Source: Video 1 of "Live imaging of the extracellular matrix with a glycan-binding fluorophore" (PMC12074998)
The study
The authors present Rhobo6, a small-molecule dye that does not enter living cells and that becomes brighter and shifts to redder wavelengths when it binds sugar chains (glycans). They test it as a label for extracellular matrix on purified matrix components, cultured cells, excised tissues and whole organisms.

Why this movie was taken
It is part of the basic description of the dye on purified substrates. There are no cells. Aggrecan, a glycan-rich matrix proteoglycan, was dried onto the glass bottom of a well, which was then completely filled with 5 µM Rhobo6 in PBS and sealed against evaporation. The dye stays in the solution throughout, with no washing. Single panel, greyscale: Rhobo6 fluorescence, brighter where more dye signal is detected. Confocal microscopy, 1 image per min overnight; the printed clock runs from 0 to 580 min. Some consecutive frames in the file may be duplicates. Scale bar 50 µm.

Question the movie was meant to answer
How does the Rhobo6 signal on the coated material behave over many hours of repeated imaging?

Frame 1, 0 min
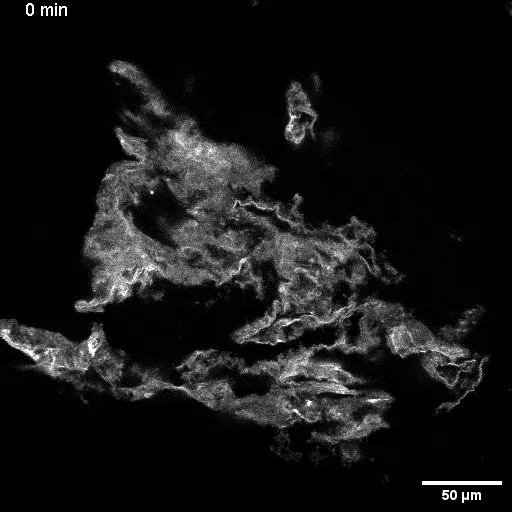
The system is a cell-free deposit of aggrecan in equilibrium with a dye bath. In cartilage, aggrecan is a protein core carrying roughly a hundred chondroitin sulfate chains plus keratan sulfate; these densely charged chains draw in water and let the tissue resist compression. Here the dried proteoglycan has been rewetted as irregular sheets and aggregates, with none of the hyaluronan-collagen architecture of cartilage. Rhobo6 carries boronic acid groups that bind sugar diols reversibly, so each chain should repeatedly capture and release dye, and brightness reports how much dye is bound at that moment.

At 0 min the aggrecan is already labelled throughout, while the surrounding solution and the gaps in the deposit stay nearly black despite 5 µM dye. That contrast without washing fits a probe that is dim when free and bright when glycan-bound, though local enrichment of dye also contributes. Brighter ridges and edges are probably folds that put more glycan into the optical section; hazier areas probably lie partly out of focus.

The overnight imaging tests whether this signal lasts. Bleached dye could be replaced from solution, whereas irreversible bleaching, loss of binding sites or detachment of aggrecan would dim it. One frame cannot yet distinguish these outcomes.

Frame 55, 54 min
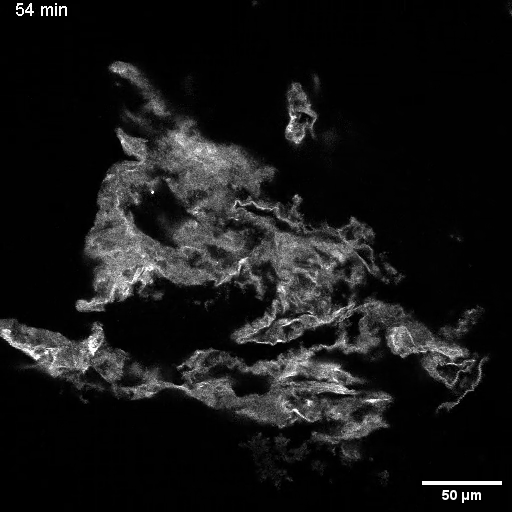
The attached aggrecan keeps its bound Rhobo6 through nearly an hour of scans, with its sheets and folds as bright at 54 min as at the start, if anything 1 to 2% brighter, and the solution still dark. Most binding sites therefore remain available and the deposit largely holds its shape, without obvious dissolution. Replacement of bleached dye from the bath could explain this, but so could little bleaching at this light dose; steady brightness alone does not separate the two.

Some material is mobile, and here its journey is visible. A faint, lacy aggregate about 35 µm across appears in open solution by 16 min, moves roughly 45 µm between 18 and 20 min, and docks at the deposit's outer margin against a smaller lacy patch that was there from the start. It was probably a loose, hydrated aggrecan cluster carried by slow flow, which makes staining of hidden glycan an unlikely explanation. Other faint clusters reach the field edges from about 33 to 44 min and at 45 min. Their dimness probably reflects sparse glycan or partial overlap with the optical section. A small fleck at the far end of the margin also enlarges slowly in place.

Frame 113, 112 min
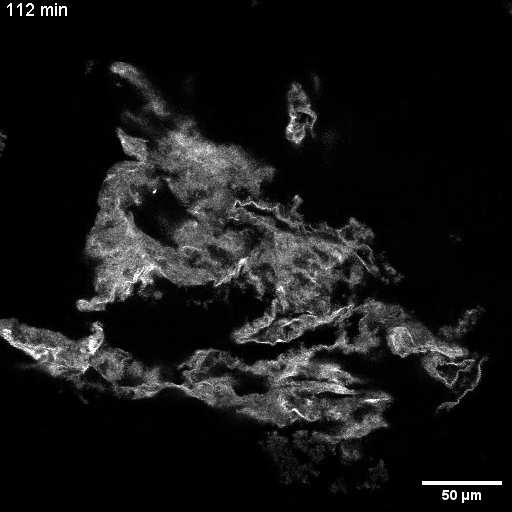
The anchored aggrecan still holds its bound Rhobo6 after nearly two hours of scanning: brightness has not fallen, and the gaps between sheets stay dark. The deposit is not perfectly rigid, because an upright flap has bent over into a hook and a few edges have shifted by about a micrometre, probably slow relaxation of the rewetted gel. Neither progressive bleaching nor loss of glycan is evident, though fast dye exchange and low bleaching per scan still predict the same result.

The loose material changes more. The docked aggregate along the outer margin regroups into denser lobes, its near edge shifting roughly 10 µm by 112 min, so it is only weakly attached. Beyond it, the small fleck at the far end of the margin grows in place into a lobe, from about 40 to 140 µm², and new flecks appear between the two. That gradual growth suggests particles sticking one after another to a fixed site, rather than arrival of one large piece.

A large faint cluster (about 670 µm²) enters at the field edge at 79 min and is gone by 87 min, while smaller ones lie near the deposit's tapered tip and the adjacent field edge at 112 min, so mobile material keeps passing. These are probably hydrated aggrecan, but aggregated dye is not excluded.

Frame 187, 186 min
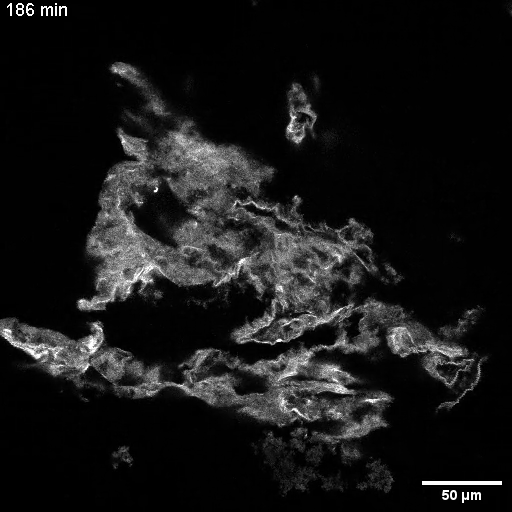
The anchored aggrecan still holds its Rhobo6 label after about three hours: sheets and folds remain as bright, with no progressive loss of signal. The dark pockets inside some sheets look slightly sharper by 186 min, and local edges keep creeping by fractions of a micrometre, probably from slow relaxation of the hydrated gel or a small focus drift rather than loss of glycan.

Loose material accumulates strongly. Along the outer margin its labelled area rises by more than half between 112 and 186 min, mainly because the lobe at the far end doubles in size, and the main aggregate also brightens by about a third while the anchored sheets barely change. More particles packed into the same optical section would explain both.

Separately, a speck settles in open solution at about 149 min and enlarges only slightly to 170 min. At 171 min a second, larger piece lies some 10 µm away, and at 172 min the two form one lacy cluster about 15 µm across, which remains at 186 min. The jump in size is therefore the joining of two pieces, not dye uptake. The clusters near the tapered tip and field edge at 112 min are gone by 124 min. A compact bright particle in the sheet's central gap becomes hooked and larger, probably by gaining material, and tiny bright flecks start to appear on the gap's inner edge.

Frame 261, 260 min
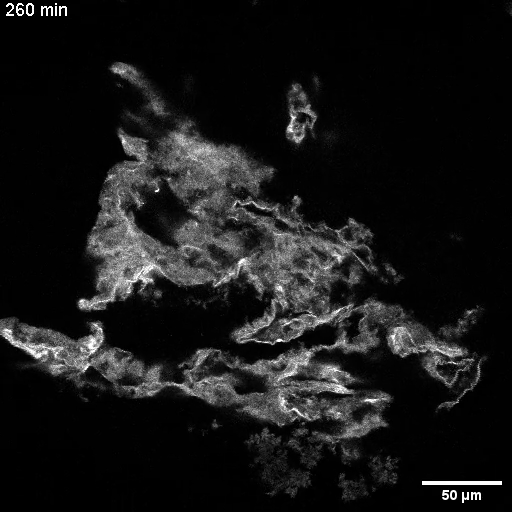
The anchored aggrecan keeps its bound Rhobo6 past four hours: sheets, folds and fine filaments hold their shape and roughly their brightness, so neither bleaching nor loss of glycan has visibly caught up with the label.

The loose material gives ground as well as gaining it. The lacy cluster in open solution holds its place to 211 min and loses most of its area at 212 min, and a faint cluster at the field edge, present from 198 min, moves off and is gone by 214 min. Because the anchored folds stay in focus, a brief fluid movement probably disturbed both weakly held pieces, rather than dye unbinding from them. The two remaining specks vanish from their site at 226 min, and in the same frame two flecks of similar size appear beside the outer margin, some 60 µm away. They are probably the same pieces, carried by flow and recaptured by 226 min; they then stay put to 260 min.

The aggregate along the outer margin keeps expanding to 250 min. Only afterwards, between about 250 and 258 min, does its middle lobe slide roughly 10 µm away from the main one and open a wider gap, so this is a later, separate rearrangement.

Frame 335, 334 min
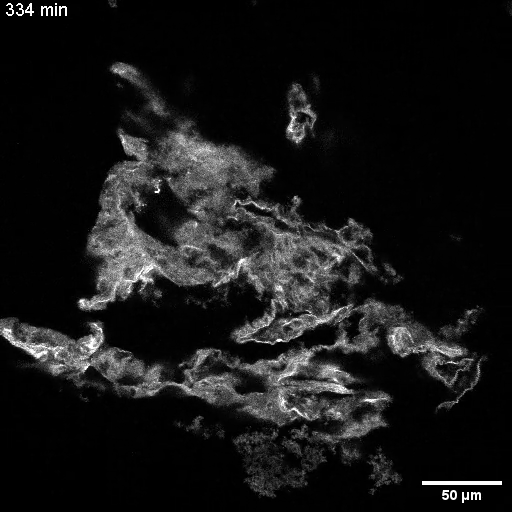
The anchored aggrecan still holds its bound Rhobo6 after five and a half hours, its folds and fine filaments nearly unchanged in shape and in brightness. Binding sites remain occupied, but low bleaching per scan and dye replacement still cannot be separated.

The loose material gains at one place and loses at another. The main lobe along the outer margin fills its gaps and grows by about half, from roughly 400 to 600 µm², and it also brightens by about 40% while the anchored sheets stay level. More particles packed into the same optical section would explain this better than a change in illumination. The middle lobe goes the other way: from about 319 min it slides away from the deposit, and at 324 min it has left the field, followed by the shrinking of a small remnant by 330 min. It therefore detached and drifted off instead of merging with the main lobe. The neighbouring lobe at the far end stays.

The small flecks on the other flank grow into a branched cluster, clearest from 309 min. These open, ragged outlines suggest small particles sticking where they first touch, probably hydrated aggrecan, with aggregated dye still possible. The hooked particle in the sheet's gap gains extra bright segments by 322 min, which favours added material over simple turning, though refolding of a thread remains possible.

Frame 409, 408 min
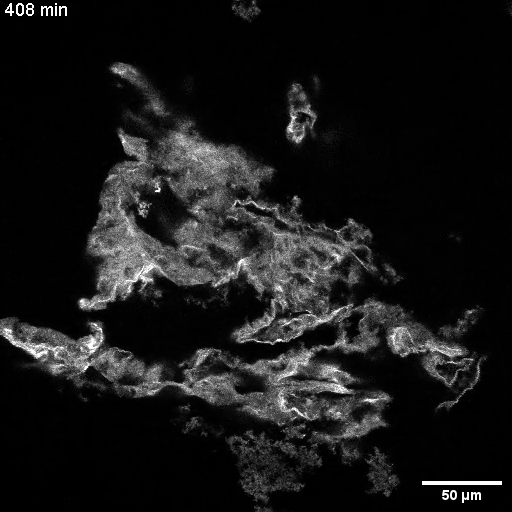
The anchored aggrecan still holds its Rhobo6 label close to seven hours in: folds, sheets and the fine terminal filament keep their shape and much the same brightness. Neither glycan loss nor cumulative bleaching is evident, though the cause of that stability remains unresolved.

Loose material keeps being captured and rearranged. Inside the sheet's gap, the bright flecks on the inner edge build up gradually from about 360 min, then jump in area between 390 and 391 min, giving a granular cluster roughly 10 µm across that persists at 408 min. The slow rise suggests small particles sticking one by one at a fixed site; the jump suggests a preformed piece joining, or movement into the optical section. The hooked particle nearby loses brightness in its extra segments around 371 min but regains bright area by 408 min, so they come and go through the section, or a thread refolds.

Along the outer margin, the main lobe extends away from the deposit from about 371 min. The lobe at the far end fills in between its branches around 378 min, while the branched cluster on the other flank gains further pieces. Weak contacts breaking and re-forming would fit. Another faint cluster passes the tapered tip at 400 min and one enters at the field edge from 404 min, so mobile material is not exhausted.

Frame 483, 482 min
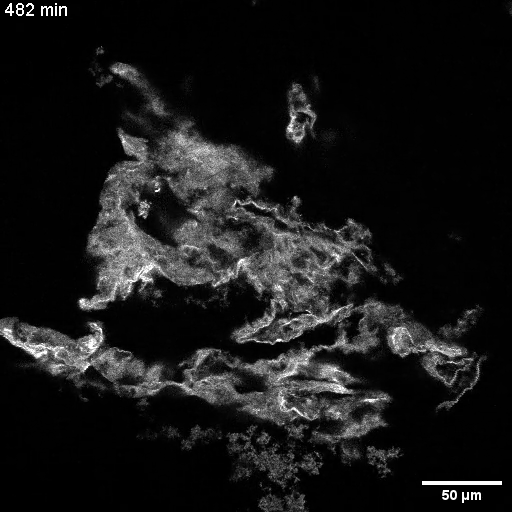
The anchored aggrecan still holds its bound Rhobo6 at eight hours, with sheets, folds and the fine terminal filament unchanged in form and much the same in brightness. Bleaching has not visibly outrun whatever sustains the label.

The loose aggregate along the outer margin opens up. Its main lobe, fairly continuous at 408 min, breaks into knobbly clumps with wider dark gaps by 482 min, and a separate clump lies farther out. Its total labelled area stays near 800 µm², so weak contacts probably rearranged rather than material or dye being lost. The lobe at the far end does lose material: about a third of its area goes within one minute at 472 min and another third of the rest at 475 min, leaving a short, sideways remnant. Such abrupt cuts fit pieces breaking away, possibly in a pulse of flow, though tilting out of the optical section could contribute.

A large faint cluster drifts past the sheet's outer edge at 439 to 441 min without sticking. Capture begins at a new site beside the deposit's tapered tip, where a small cluster lands at about 455 min and roughly doubles between 472 and 476 min. The granular cluster in the sheet's gap persists, suggesting firmer attachment there, whereas the field-edge cluster has left by 420 min.

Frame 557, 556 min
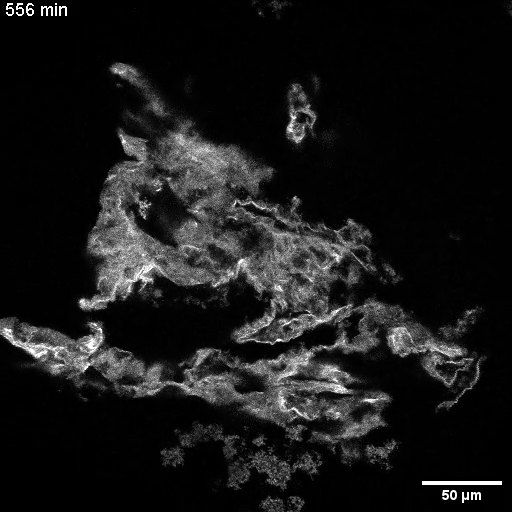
The anchored aggrecan still holds its bound Rhobo6 after more than nine hours, with folds, sheets and the fine terminal filament keeping their form and much the same brightness. Over nearly the whole run the label shows no visible cumulative loss, although separating dye replacement from low bleaching would need a local bleaching test or dye removal.

The loose material remains restless. On the flank of the main lobe away from the shrunken far-end lobe, the branched cluster gains pieces that float in: one docks on its free side at 490 min, making a new arm, and a clump waiting alongside since 488 min bridges to it at 502 min, giving a cross. It then loses pieces, the bridge by about 508 min and an upper arm at 524 min, which leaves an arc and a rounded clump. The shape at 556 min thus comes from docking and breakage as much as from compaction. The main lobe separates into denser clumps, which shine about 40% brighter than at 482 min while the anchored sheets do not change, probably because particles pack more tightly in the optical section.

Capture at the tapered tip proved temporary: its cluster keeps nearly full size to 524 min, then comes off between 525 and 527 min. A cluster of similar size appears nearer the field edge at 527 min and lodges there by 529 min, possibly the same one.

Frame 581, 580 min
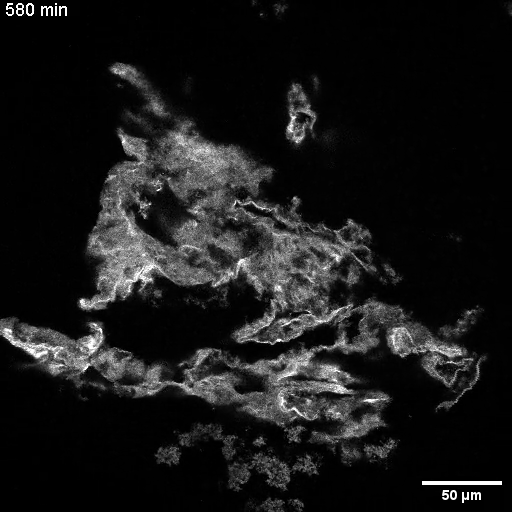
The anchored aggrecan ends the run still carrying bound Rhobo6: at 580 min its sheets, folds and fine terminal filament match those at 556 min in form and brightness, and the sheet interiors are about 7% brighter than at the start. For this substrate and light dose, the label therefore lasts through overnight imaging without visible cumulative loss. Reversible binding from a retained bath would allow bleached dye to be replaced, but the movie never shows that exchange directly, and little bleaching per scan remains a sufficient explanation. The small rise could come from slow dye entry into dense gel, settling of the gel or a slight focus change.

The loose material is quieter than before. The arc beside the main lobe keeps its layout, with only a slight shift of its rounded end clump, and the outermost clumps at the nearby field edge gain a faint sideways extension. A cluster of about 100 µm² (roughly 11 µm across) comes into view in open solution beyond the terminal filament at 573 min, hovers nearly in place from 575 to 577 min and is gone at 578 min, so it was probably drifting through the optical section. Mobile, dye-bearing material is thus still present after nearly ten hours, whether shed aggrecan or aggregated dye.

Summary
Aggrecan's densely packed sugar chains bind Rhobo6, which brightens on binding, so the dried and rewetted deposit stands out from the unwashed dye bath already at 0 min. Boronic acid binding to sugar diols is known to be reversible (PMC8155662), so chains probably release and recapture dye while bleached molecules can be replaced from solution; the movie shows only the net result. The anchored sheets, folds and terminal filament stay labelled to 580 min, with sheet interiors about 7% brighter than at the start. Their shape relaxes slightly, most shifts being under 1 to 2 µm, as when an upright flap bends into a hook. Loose, faintly labelled material behaves differently. One aggregate drifts in and docks at the outer margin at 20 min; small flecks grow in place over hours; pieces join, as at 172 min, and break away, as at 324 and 472 min. The main lobe is a broad mass by 334 min, opens into knobbly clumps by 482 min and brightens roughly threefold over the run. Captures can be temporary, as at the tapered tip from about 455 to 526 min. With no cells, fluid movement and weak adhesion are the likely causes.

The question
The movie answers the behavioural question clearly, but leaves the mechanism open. Rhobo6 signal on anchored aggrecan persists through nearly ten hours of scanning: sheet interiors rise slowly by about 7% instead of fading, the isolated fragment stays within a few percent, and the dark background does not climb. This assumes constant display scaling, which the steady background and fragment support but do not prove. Total field brightness would mislead, because labelled material arrives and brightens during the run, so anchored regions should be measured separately. Reversible exchange with retained dye and low bleaching per scan both fit; neither bleaching recovery nor dye removal was tested. Exchangeable labels of other kinds do resist bleaching by replacement from a reservoir (PMC6972974), which makes the first explanation plausible.

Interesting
First, the loose material grows and brightens while the anchored aggrecan barely changes. At the far end of the margin a fleck grows smoothly from about 12 µm² at 0 min to 330 µm² at 210 min, and the main lobe becomes about three times brighter by 580 min. This could be aggrecan clusters accreting and packing, or dye aggregates growing on the glass; I am confident of the change but not of its identity. Core-protein immunolabelling, chondroitinase treatment and a dye-only well would help.

Second, the anchored sheets reshape at a falling rate: about half the total change in local pattern is over by 112 min, and little is added after about 400 min. This could reflect a slowly relaxing hydrated gel whose charged chains draw in water. I am fairly sure of the slowing and unsure of the cause. Z-stacks from first wetting, at different salt concentrations and with or without dye, would separate swelling from focus drift.

Third, flecks in the sheet's gap, visible by about 186 min, build from 360 min into a granular cluster, with a jump at 390 to 391 min, and it remains at 580 min, whereas the tapered-tip cluster is lost within minutes after 524 min. Local surface or shelter from flow might favour retention; confidence is low with so few events. Controlled flow over coated and passivated glass could test this.

